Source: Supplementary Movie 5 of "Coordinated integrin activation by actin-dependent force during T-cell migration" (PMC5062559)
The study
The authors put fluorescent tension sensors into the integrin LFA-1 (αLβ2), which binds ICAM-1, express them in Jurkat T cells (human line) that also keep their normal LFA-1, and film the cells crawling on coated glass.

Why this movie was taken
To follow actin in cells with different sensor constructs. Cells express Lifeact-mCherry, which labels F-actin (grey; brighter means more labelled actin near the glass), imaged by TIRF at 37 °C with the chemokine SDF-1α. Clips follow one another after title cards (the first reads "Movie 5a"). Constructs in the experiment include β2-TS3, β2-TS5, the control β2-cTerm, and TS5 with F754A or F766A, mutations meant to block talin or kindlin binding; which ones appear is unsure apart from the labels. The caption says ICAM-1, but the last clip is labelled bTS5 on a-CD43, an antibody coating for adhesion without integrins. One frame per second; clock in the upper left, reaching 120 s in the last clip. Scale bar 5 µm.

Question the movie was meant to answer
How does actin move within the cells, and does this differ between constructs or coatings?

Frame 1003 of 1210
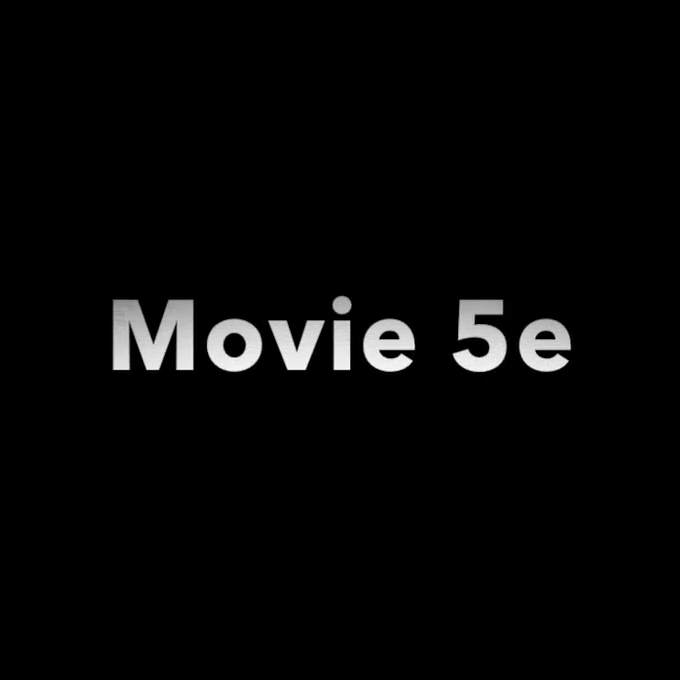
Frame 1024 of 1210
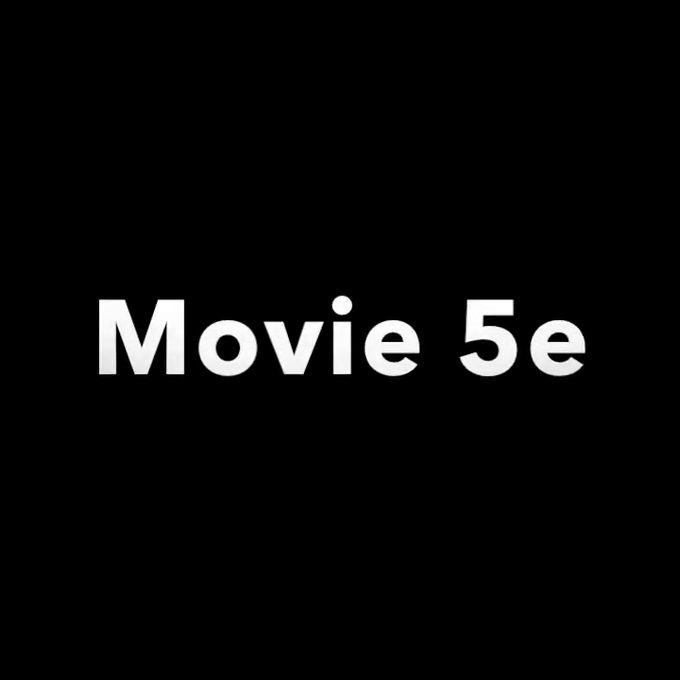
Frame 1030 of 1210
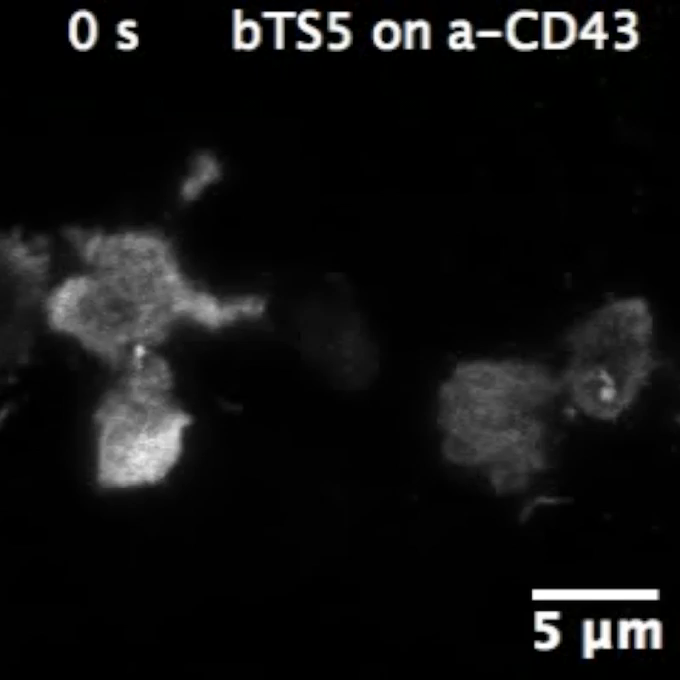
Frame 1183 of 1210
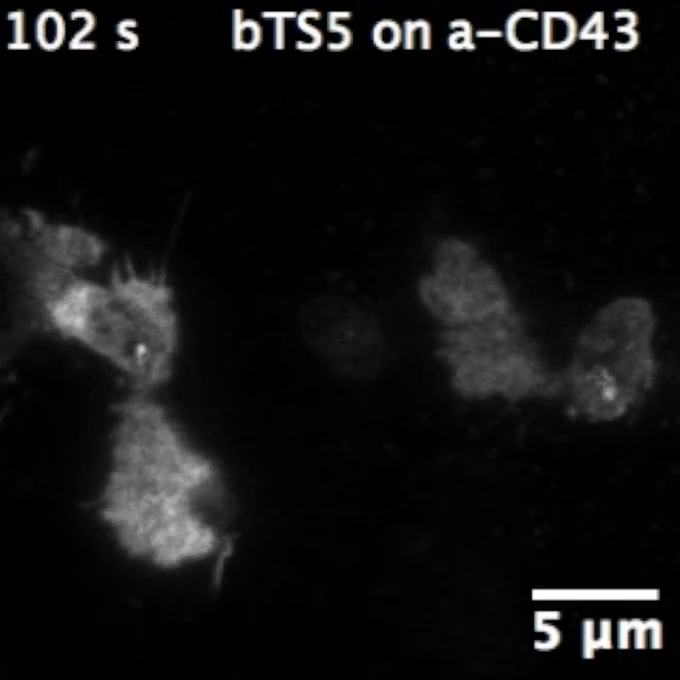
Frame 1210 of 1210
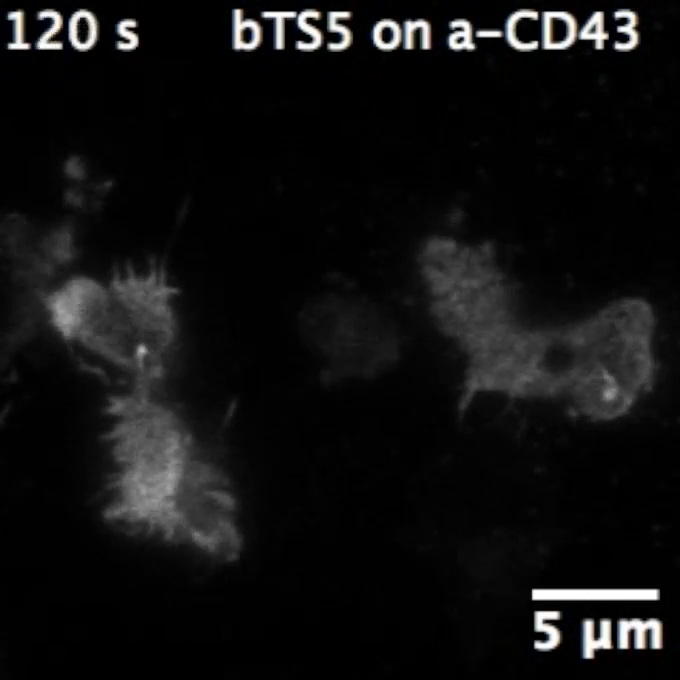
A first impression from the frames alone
On anti-CD43 the active contacts swing around fixed anchors instead of travelling away. Seen: the third cell's main contact lies to one side of the hooked-focus contact at 0 s and to the other side by 96-120 s. It stays roughly 5 µm away, so its path is an arc of about 50 degrees (by eye), while the hooked contact stays put. A thin bridge joins the two and widens by 120 s. The lower cell likewise extends and withdraws but stays joined to its fixed narrow focus. Known: CD43 concentrates at the uropod of polarised T cells and can link to actin through ERM proteins. Inference: the antibody may trap the uropod, so these are single cells with a glued rear and a roaming front. Poor net travel would then come partly from rear anchoring, not only from lack of integrin grip at the front. Touching cells remain possible.

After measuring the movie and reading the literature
T-cell fronts roam while a second contact stays put
In one clip of T cells on an anti-CD43 coating, two still actin patches sit beside two moving ones, of which one swings about 42 degrees and the other only extends and shrinks; whether each pair is one cell held by its rear is likely but could not be tested.

The tests that would settle this idea (a membrane dye, a uropod marker, a coating that does not bind CD43) cannot be run on this movie. What follows rests on two bridged pairs of contacts in one clip.

T cells on anti-CD43 leave two kinds of footprint here. One sits still; the other grows, shrinks and changes direction. The first reader proposed that the still one is a cell's rear, glued by antibody, with the front roaming around it.

The still footprints are real in both pairs: their foci hold position to 0.03 µm. The swing is real in one of two. The right active contact turns about 42° around the hooked focus while its distance creeps from 4.7 to 5.7 µm, by new protrusion on one side and loss on the other. The lower-left contact only extends and withdraws, with a 12-15° change of angle. The bridge fluctuates before a second link closes at the end.

The actin also differs. With bright foci masked, the pattern in both still contacts correlates at about 0.7 after 30 s, against 0.17 or less in both active ones. The same kind of measure in small tiles finds r above 0.5 in 19 of 56 tiles on anti-CD43, and none of 243 in the wt and TS5 clips on ICAM-1. But the mutants on ICAM-1 also have some (7 of 149 and 2 of 50), and F766A's median equals CD43's. Lasting contact area is likewise similar for F754A. So still patches are commonest here, not unique to CD43, and each condition is one clip.

Are the pairs single cells? More likely than not. Brightness matches within pairs and differs between them, contacts lie 5 µm apart, and flow in the lower contact heads for the focus, slowing to zero at the neck. Against this, a cell-cell boundary could also lie at the neck, a lone dim contact is fairly static, and the upper-left contact makes its own protrusions.

That the still part is a uropod held through CD43 is inference; CD43 gathers there, but these contacts are large and hollow. That anchoring limits travel is untested. None of five other movies sampled shows an anti-CD43 label.

The paper says cells on this coating did not migrate well and flowed fastest. Fig. 6a shows the left pair but uses only the lower contact; Figs 3 and 4 add force and height data. A transiently anchoring uropod is known in collagen. What is left is a small, uncertain new case.

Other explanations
1. Two touching cells, one quiet and one active (about 35-40%). For: lone static contact (0.52), flow stopping at the neck, protrusions of the upper-left contact. Against: matched brightness, close spacing, continuous bridge. 
2. One cell stuck generically under its body, not by the uropod (about as likely as the uropod version). For: still contacts are large and hollow (10-14 and 16-25 µm²); CD43 is on the whole surface (established knowledge). Against: nothing here decides. 
3. Poor travel comes from front slippage, as the authors' model implies; not exclusive with anchoring. For: their 182-204 nm/s flow. My flow is lower, about 40-65 nm/s, because it averages interior regions while theirs is at the outermost edge. 
4. Not specific to CD43: lasting contact area at threshold 30 is 0.42 of mean on CD43 and 0.38-0.40 for F754A on ICAM-1 (wt 0.27, F766A 0.23, TS5 0). Static-texture tiles also occur in both mutant clips (7 of 149, 2 of 50). It may go with weak integrin linkage rather than with CD43. 
5. Drift, focus or display artefact (below 3%): still and moving contacts share the same frames.

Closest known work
PMC2276041 (opened), nearest idea: review placing CD43 in the T-cell uropod with moesin, and describing the uropod transiently anchoring T cells in 3-D collagen while the front extends. Same: held rear, active front. Differs: no antibody coating, no actin persistence. It also calls CD43 putatively anti-adhesive. 
PMC5062559 (source, opened): same clip; poor migration and fast flow; no still contact described. 
PMC3826749 (opened): CD43 and ERM proteins go to the uropod (CD43 in 73.5% of wild-type cells); no anchoring to antibody. 
PMC3808352 (abstract only): filamin-A-null neutrophils fail to retract the uropod; other cause. 
PMC7991639 (abstract only): T cells on anti-CD45 patterns; no roaming front. 
Left as new: the side-by-side measurement in one clip of a still, slowly changing actin contact and a flowing, roaming one on anti-CD43. Open papers only, by title and abstract.

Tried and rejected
Swinging as a shared behaviour: 1 of 2 only. Steady bridge widening: fluctuates. Lasting area as CD43-specific: F754A similar. Static texture as CD43-only: mutants on ICAM-1 have some static tiles and F766A has the same median. Flow through the right bridge: line-based speeds in the active right contact unreliable (low correlation, mixed signs), though 2-D tracking gave mean flow toward the bridge. A synthetic 190 nm/s shift was recovered at 20 of 22 positions. Volume exchange from areas: not decisive. The 0.89 for the hook in checks is probably raised by the bright hook; 0.72 with it masked. A check returned nothing and was redone.

